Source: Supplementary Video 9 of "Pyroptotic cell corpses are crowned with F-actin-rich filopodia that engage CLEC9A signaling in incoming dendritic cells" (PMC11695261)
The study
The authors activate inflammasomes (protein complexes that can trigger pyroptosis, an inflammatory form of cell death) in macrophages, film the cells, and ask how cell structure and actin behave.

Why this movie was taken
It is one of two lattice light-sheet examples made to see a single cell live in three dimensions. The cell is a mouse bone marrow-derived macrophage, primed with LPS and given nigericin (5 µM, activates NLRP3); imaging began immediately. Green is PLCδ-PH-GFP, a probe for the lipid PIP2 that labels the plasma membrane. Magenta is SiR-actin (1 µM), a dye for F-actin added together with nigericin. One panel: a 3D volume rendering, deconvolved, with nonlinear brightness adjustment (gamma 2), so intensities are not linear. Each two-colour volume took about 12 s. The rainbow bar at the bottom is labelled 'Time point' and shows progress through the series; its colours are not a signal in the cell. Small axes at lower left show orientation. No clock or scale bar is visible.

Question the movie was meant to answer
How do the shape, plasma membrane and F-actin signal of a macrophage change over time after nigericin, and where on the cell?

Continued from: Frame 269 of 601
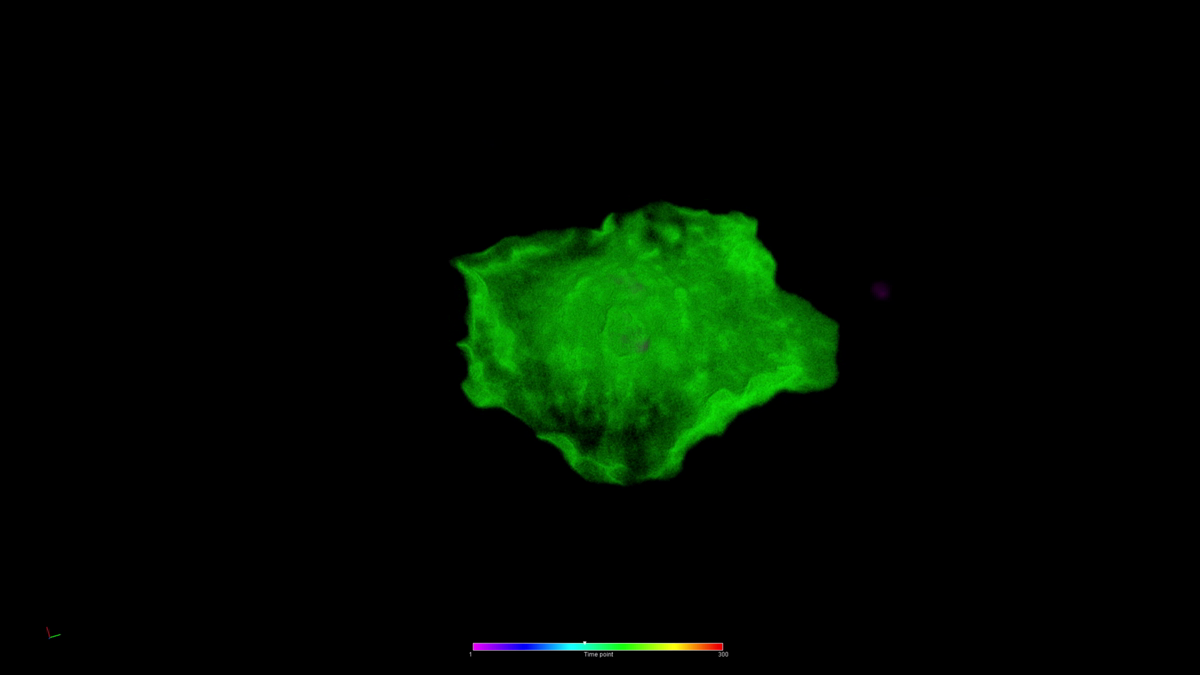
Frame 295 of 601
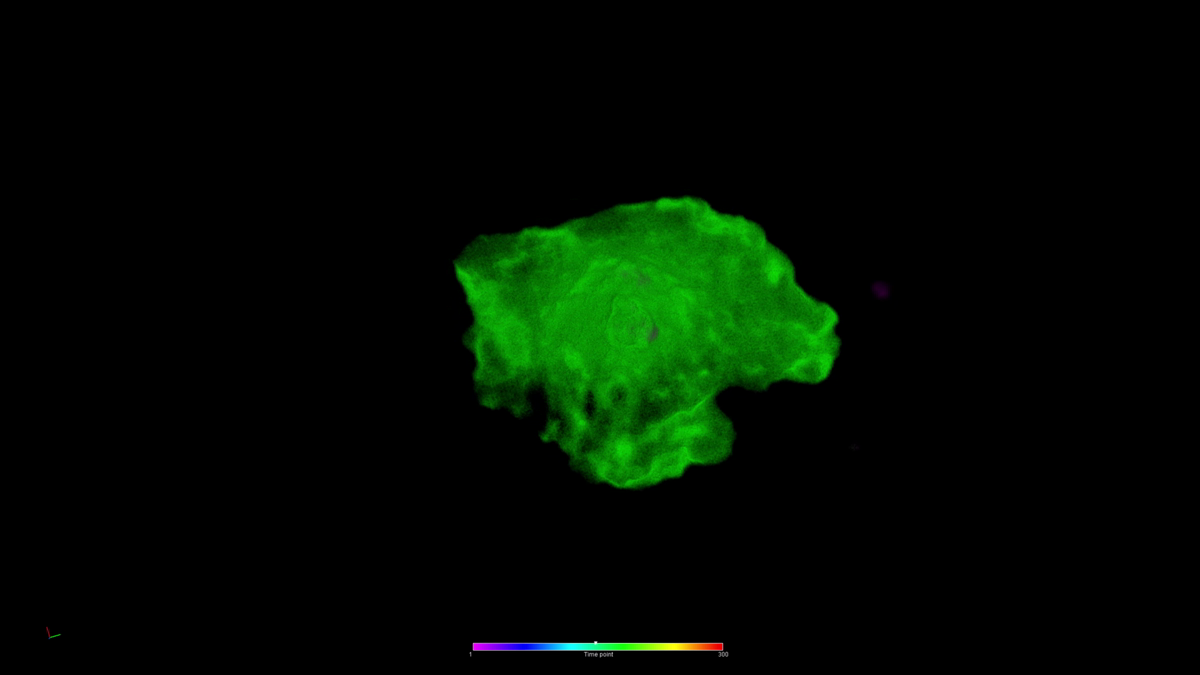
The macrophage runs a full protrude-and-fold cycle on its distal lobe in about two and a half minutes, then starts another at the same place. A dim veil slides out beyond the rolled band within about 25 s, gains a PLCδ-PH-bright rim and by about 80 s has crumpled back into a folded mass. A small nub then appears on that flank and rounds into a lobe within roughly 25 s. This repetition fits Arp2/3-driven ruffling against myosin pulling, although the rounded onset could be a bleb.

Behind the lobe, the dim streaked zone breaks into separate dark patches and the adjoining edge becomes ragged as a notch opens. Probably thin lamella is retracting unevenly between adhesions; true gaps, or signal below display threshold, cannot be separated. Elsewhere, the cell fills the concavity beside its blunt lobe, whose tip upfolds.

The greyish patch stands out more because PLCδ-PH over it weakens; its SiR-actin signal does not rise, and neither does that of the fainter spots or the cell as a whole. The dye is therefore still not loading visibly after almost half an hour. The cell shows no cortical network, ballooning or visible lysis.

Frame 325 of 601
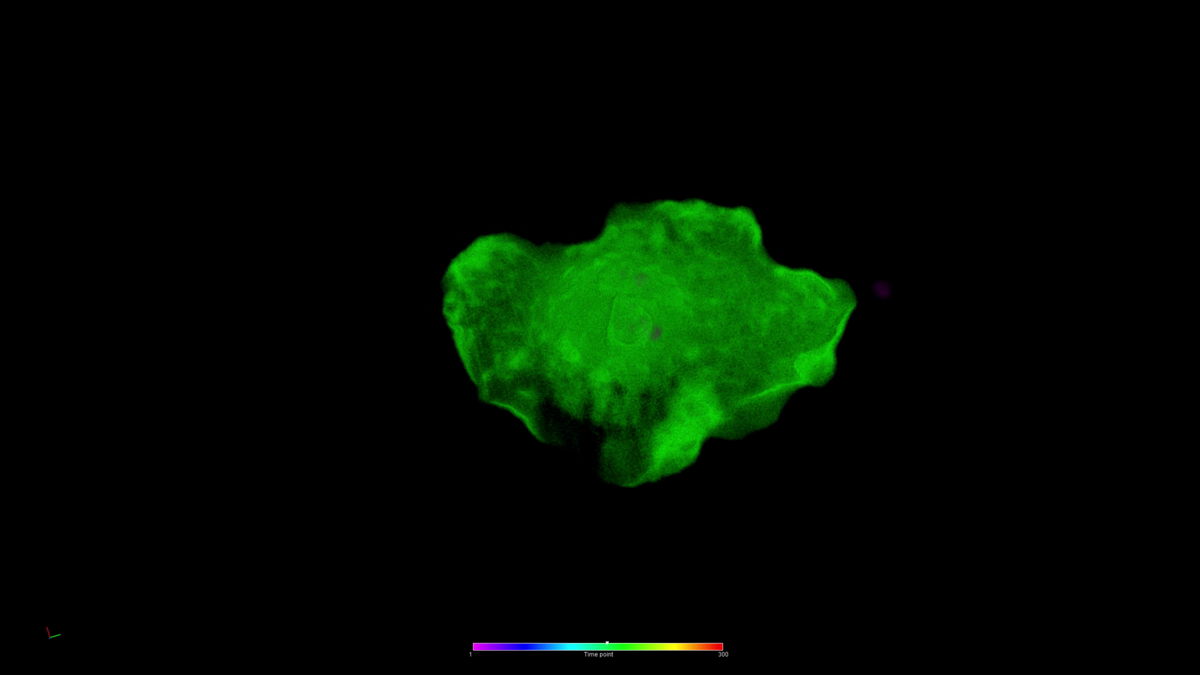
The macrophage turns from retraction to near-simultaneous spreading on opposite flanks over about three minutes. The nub on the distal lobe becomes, within about 30 s, a smooth, sharply rimmed PLCδ-PH-bright mound, while the blunt lobe goes spiky and shortens. The mound never balloons. It elongates and merges toward the body, which fits a folded ruffle or a bleb being reabsorbed; a macropinocytic cup is possible, but I see no vesicle pinching off.

After about a minute and a half, dim, smooth veils push out within roughly 30 s from the blunt lobe and the opposite flank, then both acquire bright folds. Probably Arp2/3-driven lamellipodia are upfolding; a shared trigger for the two cannot be shown. Sheet also refills part of the ragged edge, favouring reversible lamellar retraction over membrane loss, although comb-like dim streaks and a dark pocket remain beside the distal lobe.

The greyish patch and its fainter companion keep their places near the oval, so both are probably cell-attached. Cortical SiR-actin remains undetected, and lysis is not visible.

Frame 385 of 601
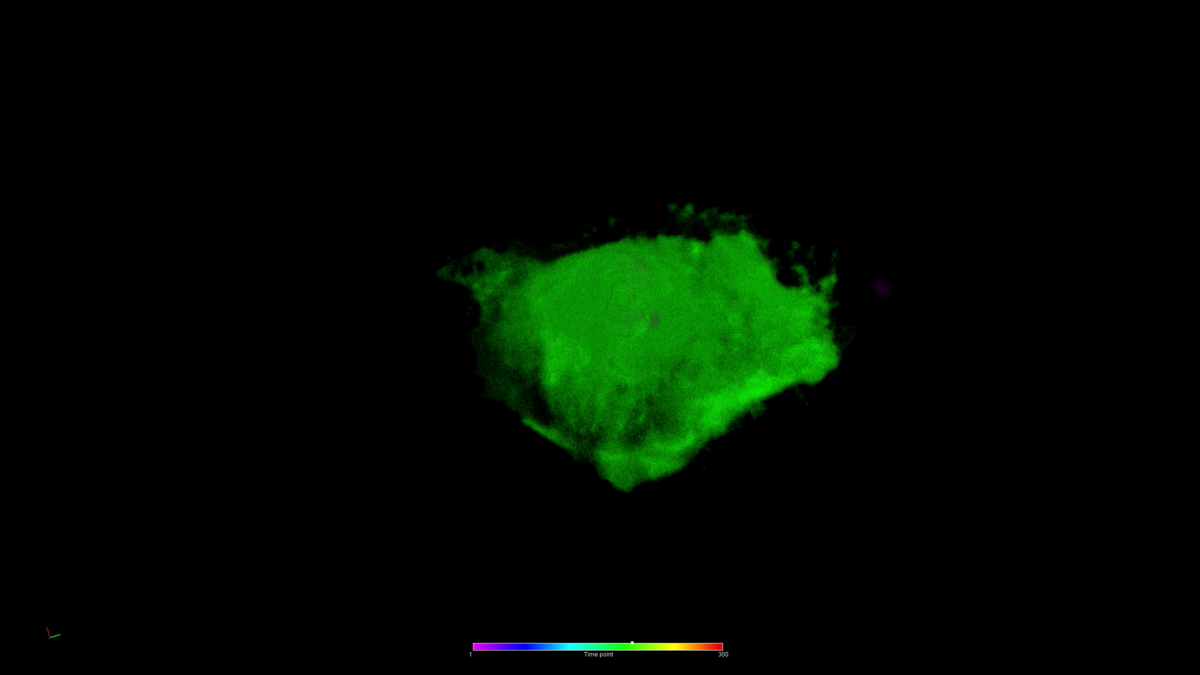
The macrophage abruptly swaps ruffling for fine spikes as PLCδ-PH begins to leave its margin, probably the onset of pyroptotic failure. For about five minutes it still behaves as before: a thin sheet bridges the dark pocket, the lower flank rolls into a thick PLCδ-PH-bright band, the opposite fan draws in to a pointed process, and a smooth, rimmed bulge appears at the far margin.

Then, within about one volume, a dozen or more thin spikes sprout around the margin, some reaching beyond the outline the cell held just before. Retraction alone would not put them there, so they are probably filopodia; in another nigericin-treated macrophage filmed in this study, filopodia likewise sprout once ruffling stops. Over the next half minute or so the far bulge and upper margins lose PLCδ-PH, leaving beads and strands, and the labelled area shrinks by about a tenth. Folds blur and the body becomes brighter and more evenly labelled. Calcium entry through gasdermin pores could explain this by hydrolysing PIP2, so that probe moves into the cytosol, and by redirecting actin assembly; neither is measured here. In other mouse macrophages, movement stops when the membrane becomes permeable, before lysis (PMC5682879).

The cell has not visibly ballooned. The greyish patch persists, while cortical SiR-actin remains undetected, so actin change is only inferred.

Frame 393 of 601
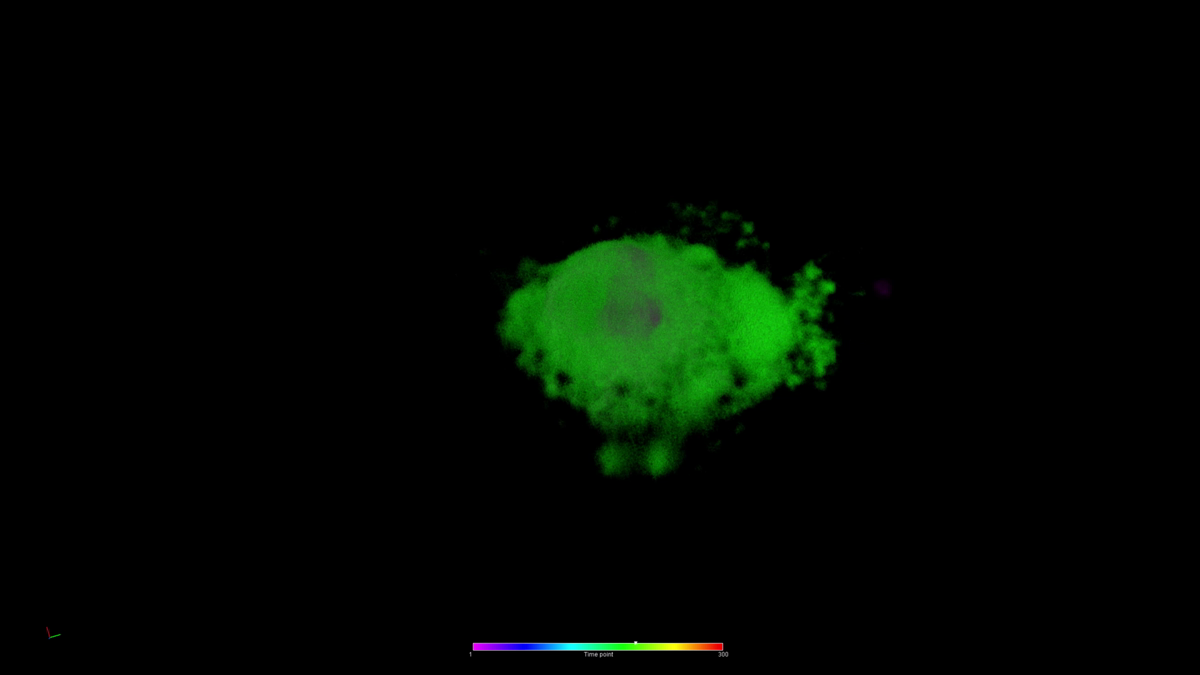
PLCδ-PH vanishes from the macrophage's remaining lamella in under a minute, most abruptly in the first 12 s or so, and SiR-actin signal then begins to rise inside the body. The side sheet, its pointed process and most of the rolled band disappear from the PLCδ-PH image, leaving two rounded remnants below the body and clusters of beads along the flank. This is too fast and widespread for ordinary retraction. PIP2 loss or probe leaving the membrane could hide sheets that are still there, so cortical collapse cannot be assumed. One flank swells into a smooth mound, which could be early ballooning or gathered membrane.

SiR-actin rises first along a band joining the greyish patch to the fainter spots near the dome's edge, then across most of the dome, sparing one oval area. It climbs while PLCδ-PH over the same place is still unchanged, so unmasking does not explain the onset; dye is probably entering through a permeabilised membrane, with stalled efflux possible too. The rise need not mean actin assembly. Round dark spots in the lower body may be vacuoles outlined by probe released into the cytosol, or gaps in thin lamella.

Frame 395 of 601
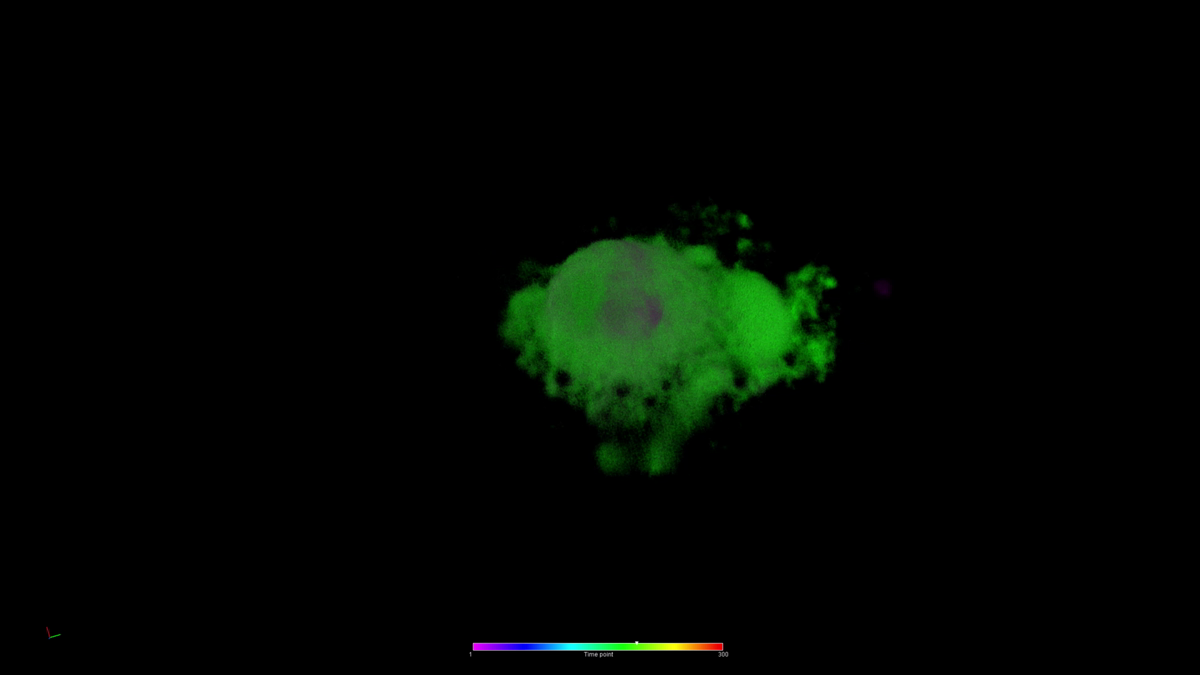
Within about one volume (roughly 12 s), the macrophage's central body stands out as a distinct dome while PLCδ-PH in the surrounding periphery thins, so the cell is probably losing PIP2 or labelled probe there, whether or not it is also losing the cortical tension that kept it spread. PLCδ-PH dims over the dome but stays strong in the flank mound, which now stands apart as a smooth, rounded bulge. That fits a bleb or early ballooning better than gathered membrane, although it has barely grown.

SiR-actin signal now reaches across most of the dome to its edge and faintly into the mound, still strongest around the original patch and weakest in the spared oval, perhaps the nucleus. Its rise began before PLCδ-PH dimmed over the dome, so dye entering through a permeabilised membrane fits better than unmasking or new actin assembly; no filaments or cortical ring appear.

The round dark spots keep their places, and others become clear beside them, so they are real structures: vacuoles or holes in the thinning lamella. One lower remnant is now visibly joined to the body by a strand, so it is not detached.

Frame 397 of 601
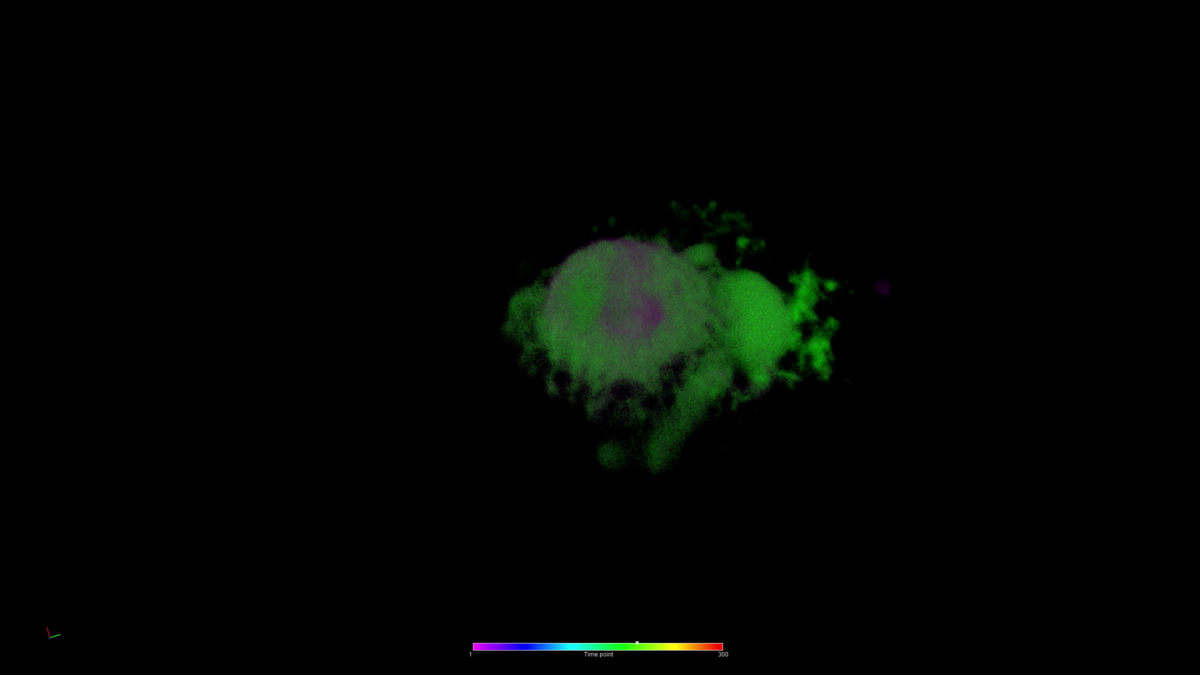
The macrophage keeps losing PLCδ-PH over about one more volume, as the probe fades from the dome and, more strongly, from the thin skirt below it. The round dark spots widen, and some merge into ragged gaps, leaving a strand as a distinct cord. At least one spot beside the mound stays dark in SiR-actin as well, so a vacuole or a true hole fits there, while the merging gaps may only be dim zones that the gamma setting removes early. The flank mound and outer beads stay bright, so the loss is not uniform bleaching. Probably PIP2 is being hydrolysed or probe is leaking out of the body, while the mound and beads retain labelled membrane or probe. The mound grows only slightly, so ballooning is still unproven.

SiR-actin strengthens around the original patch and throughout most of the dome. A thin SiR-dominated rim seems to trace the dome's upper edge, but SiR-actin is no stronger there than inside; PLCδ-PH has simply faded at the edge. There is thus still no sign of a labelled cortex, and continued dye entry explains the rise without new assembly.

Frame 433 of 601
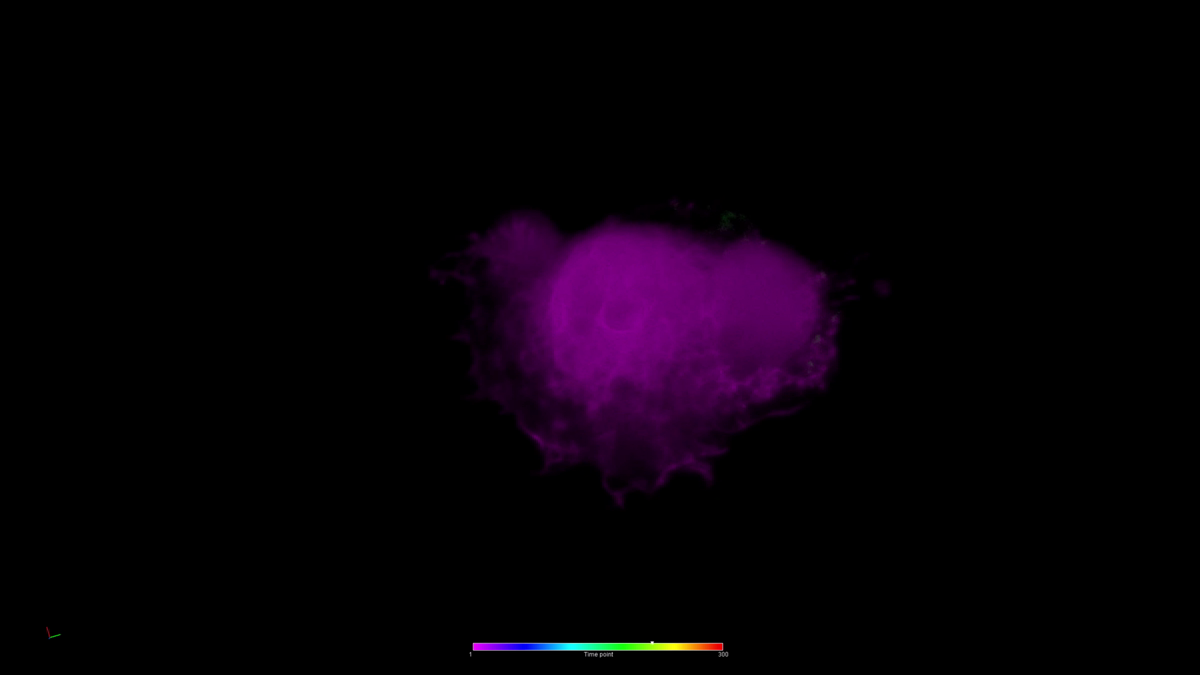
The macrophage now loses its membrane barrier, so lysis is the likeliest reading. Within about 36 s, PLCδ-PH vanishes from the dome and flank mound, lingering last in the SiR-poor oval and the mound, but it stays in the outer beads, which fade over the next three minutes. The probe has probably come off hydrolysed PIP2 and escaped through gasdermin pores or a ruptured membrane (NINJ1-driven in other work, PMC9754625), while the beads are probably sealed membrane fragments that hold it longer.

SiR-actin then climbs about fourfold through the dome, mound and skirt, as expected of dye flooding in, so it does not show new actin assembly. The mound enlarges smoothly without a visible actin rim, and a smaller bulge emerges on the opposite flank; both fit ballooning over a weak or missing cortex.

Below and along both flanks, a skirt of mesh and pointed edge strands resolves. It covers about nine tenths of the area the cell held just before its edge changed, so most of the lamella never withdrew; it lost its PLCδ-PH. Some strands reach outside that outline, so they probably include actin cores of the spikes that sprouted beforehand as well as F-actin left at adhesions. The old central oval becomes a curved rim around a dimmer centre, suggesting an internal boundary rather than a surface cup.

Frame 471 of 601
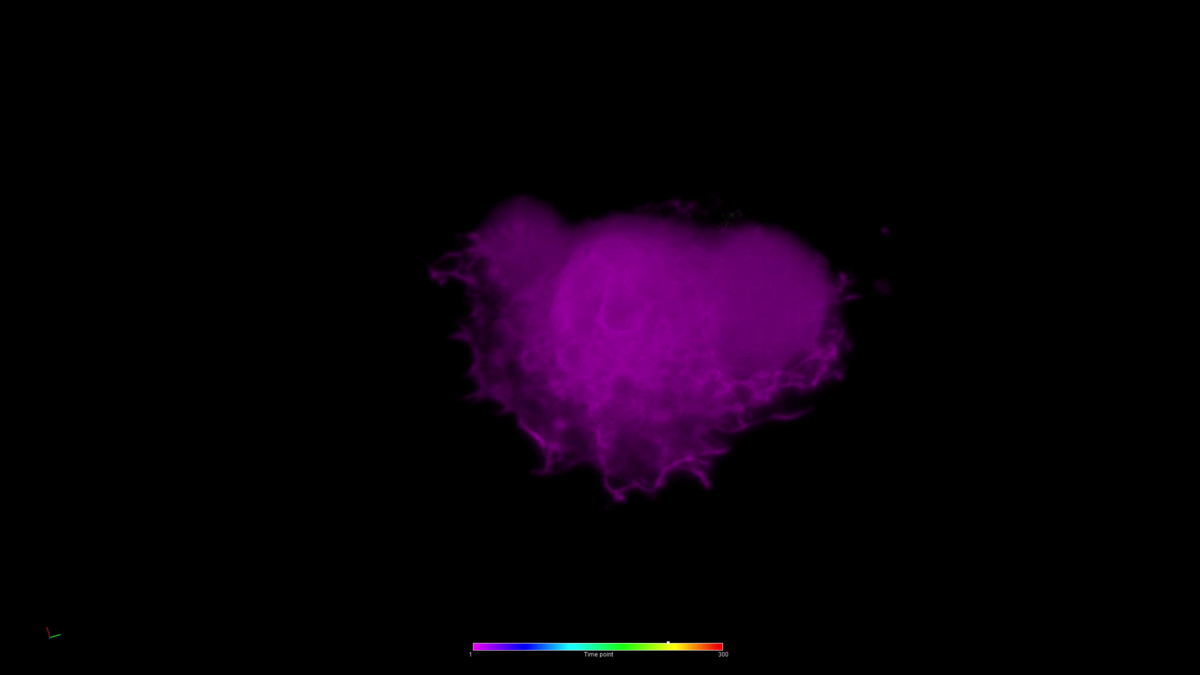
The macrophage is now a swollen remnant whose active movement has stopped. Over nearly four minutes, its spiky skirt holds almost the same outline, with no new protrusion or retraction, as expected once ATP and ion gradients are lost. The flank mound and the smaller opposite bulge still enlarge smoothly, each by roughly a fifth in radius, more slowly than before. This strengthens the ballooning reading: water probably follows trapped macromolecules into membrane with little cortical support.

SiR-actin rises by nearly half, most clearly in the edge strands and basal mesh, whose positions barely change. Dye is therefore probably still binding F-actin already present in spikes and at adhesions, rather than reporting new assembly. The dome and balloons stay diffuse with no clear actin rim, fitting cortical loss there, although free or nonspecifically bound dye could hide a thin one. The last PLCδ-PH beads fade almost completely.

The curved rim inside the dome stays put and sharpens, extending upward as a line. It is probably a fixed internal fold, perhaps at the nucleus, rather than a dye particle.

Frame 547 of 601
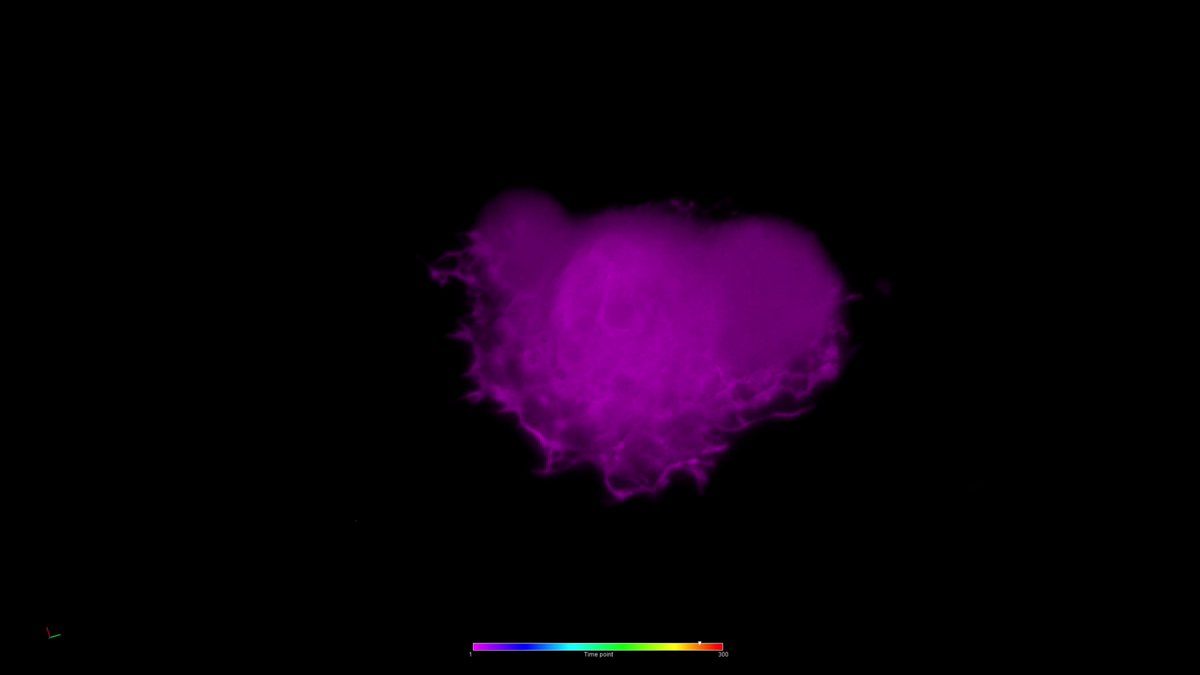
The macrophage is now a slowly settling corpse: over about seven and a half minutes only its balloons and a few loose strands change. The flank mound and the opposite bulge expand slightly further, smoothly and without a visible actin rim, and the mound begins to overlap the spikes beside it. This slow growth fits lingering osmotic swelling of membrane with little cortical support. It also suggests the balloons are not freely open, although small pores would still allow swelling.

The skirt keeps its outline, so residual F-actin probably still holds it at adhesions. Some lower strands bend or shift, and one edge prong curls inward, probably as passive movement of partly detached strands. SiR-actin rises by only about a sixth, mainly in the body and basal mesh, so dye entry and binding may be nearing equilibrium. The curved internal rim stays fixed, and PLCδ-PH does not return, so I see no sign of membrane repair.

